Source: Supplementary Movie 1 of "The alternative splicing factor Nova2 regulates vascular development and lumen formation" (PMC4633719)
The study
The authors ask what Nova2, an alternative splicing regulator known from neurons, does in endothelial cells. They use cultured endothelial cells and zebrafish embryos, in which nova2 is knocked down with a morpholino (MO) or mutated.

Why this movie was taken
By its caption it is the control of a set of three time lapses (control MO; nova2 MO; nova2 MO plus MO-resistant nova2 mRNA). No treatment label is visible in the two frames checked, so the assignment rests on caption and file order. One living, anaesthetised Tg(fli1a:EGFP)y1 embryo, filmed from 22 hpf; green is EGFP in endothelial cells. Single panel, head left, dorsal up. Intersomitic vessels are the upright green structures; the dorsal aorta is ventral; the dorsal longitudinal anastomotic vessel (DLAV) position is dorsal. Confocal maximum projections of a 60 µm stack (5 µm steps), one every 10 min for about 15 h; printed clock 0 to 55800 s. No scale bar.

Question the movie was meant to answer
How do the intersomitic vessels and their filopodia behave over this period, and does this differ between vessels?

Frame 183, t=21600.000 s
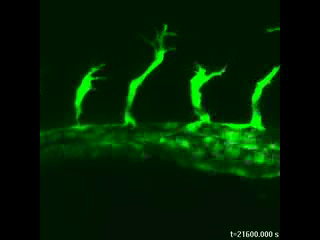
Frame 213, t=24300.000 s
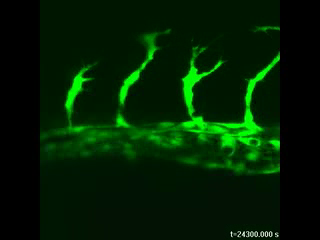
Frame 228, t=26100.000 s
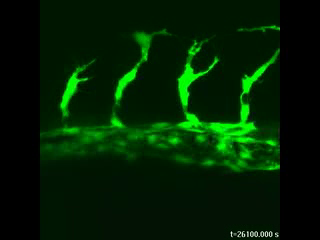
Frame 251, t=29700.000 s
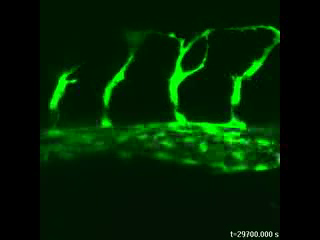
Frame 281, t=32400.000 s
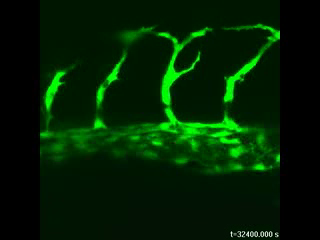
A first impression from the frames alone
A round, thin-walled void bulges in the sixth stalk, breaks into smaller gaps and refills. Seen: at 25200 s the filled stalk is interrupted, with a strand along the headward side. At 26100 s a near-circular EGFP-poor space with a thin rim lies between two blunt blocks of cytoplasm. At 27000 s it is several small gaps, and by 28800 s the upper stalk is solid. Established elsewhere: lumens can form inside endothelial cells or between them. Inference: a pressurised pocket that inflated and collapsed fits better than simple stretching, because the outline is round and about as wide as the stalk. Alternatives are a large vacuole, two strands around a gap, or an EGFP-negative cell squeezing through. Collapse into several pockets rather than gradual shrinkage is not explained by the background.

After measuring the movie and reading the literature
Hollow pockets open and close in growing vessels
In one growing fish blood vessel a round, thin-walled hollow about as wide as the vessel was seen in two images 15 minutes apart and then vanished, while a longer-lasting hollow appeared nearer the aorta; a similar hollow was seen in the neighbouring vessel.

The mechanism cannot be tested here: the movie has one colour, projected, with no apical, junction or dye label. What follows is one event in one stalk of one control embryo.

The first reader saw something real. The sixth intersomitic stalk, continuous just before, is interrupted at mid-height in two successive images by a round EGFP-poor space, about 10 pixels across and as wide as the stalk, between two blunt bright blocks. Its headward wall is a curved bright line. Its interior averages 38-47, against 25-29 at the same distance outside the vessel, so a dim EGFP layer probably covers it. That fits a thin-walled compartment better than open tissue, although the tailward wall is weak.

Three corrections follow. First, the step is 15 minutes, not 10. The broken-up stage is one image, so how the void collapsed is not resolved. Second, 'refills' is half the story: as the void vanishes, a dim stretch of similar length opens nearer the aorta, lasts for hours and comes to look like a two-edged tube. EGFP shows no clear gain on refilling, but it had fallen from 65 to 54 thousand units before the void and fell again later, with 11-12% of pixels saturated, so I do not claim conservation. Third, it is less unusual than it looked. Dim gaps are common near sprout feet, and the fifth stalk, an hour or more earlier, shows a dim two-edged gap between two blunt blocks. I had first read that stalk, by eye, as only a thin neck; that was wrong.

The best explanation, at about 65%, is an unstable early lumen pocket at about 29 hpf, displaced as space opened on the aortic side. The nearest opened paper describes just this instability: in segmental-artery stalk cells the lumen inflates from either side, collapses easily, and can push the nucleus like a piston. Isolated transient pockets are known in rasip1 mutants. A separate vacuole, two cell bodies parting and rejoining, or an unlabelled cell cannot be excluded; in the fifth sprout a thinned stalk was refilled from its base without any void.

No such void was confirmed in the morphant or rescue movie, but those are dimmer, and the detector was proven only on this movie. The source paper's text, Figs 5 and 6 and Supplementary Figs 9 and 11 do not mention or show it.

Verdict: real, but most likely ordinary lumen instability. Left as new is one round, closed-off pocket preceding the lasting hollow in a control sprout.

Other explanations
1. Two cell bodies parting and rejoining with a stretched strand between (about 15%). For: a foot block and an upper block had merged at frames 190-205, and in the fifth sprout at frames 38-58 a thinned, broken stalk was refilled from the base with no void. Against: outward-bowed wall and dim cover.
2. Large intracellular vacuole unrelated to the lumen (about 10%). For: round, separated from the aorta by a bright block. Against: longer-lasting hollow follows nearby. Not separable here.
3. EGFP-negative cell pressing on or through the stalk (about 5%). For: convex wall on one side. Against: dim EGFP over the void; no second label.
4. Cell division (about 3%). No rounded bright cell precedes it and the blocks rejoin; 15-min sampling could miss mitosis.
5. Artefact (about 2%). Motion distortion does occur (frame 437), but the void is in two acquisitions. The single break-up image is less secure.

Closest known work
PMC4610218 (opened) is nearest. Same: zebrafish segmental-artery stalk cells; lumen seen as an empty zone bounded by cytoplasm, inflating from either side of the nucleus, easily collapsed, nucleus shifted like a piston. Differs: junction and cytoplasm labels, focus on dividing cells; a pocket breaking into several is not in the passages read. Left as new: at most one unlabelled example in a control embryo, with a round closed-off pocket before the lasting hollow.
PMC8380458 (opened): transient isolated intracellular luminal pockets in rasip1 mutants, dorsal ISV/DLAV; wild-type lumens form continuously within 30 min. Differs: mutant, dorsal.
PMC7603353 (opened): spherical inverse blebs into cytoplasm under blood pressure. Differs: from an existing lumen.
PMC11841990 (opened): hydrostatic pressure in sprouts; no such pocket in the passages read.
PMC11550478, PMC11564304, PMC4401649: abstracts only.

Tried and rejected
Repeated or spliced images: excluded. Open tissue gap: disfavoured by distance-matched brightness. First void detector (disk closing) missed the known void, so its output was discarded; the second finds it at 220 and 228 but also makes many other hits. My earlier by-eye statement that the fifth stalk has only a thin neck was wrong: enlarged frames show a two-edged gap. Strict EGFP conservation: not supported over the longer window. Non-square pixels: excluded. Size in micrometres: no scale bar.

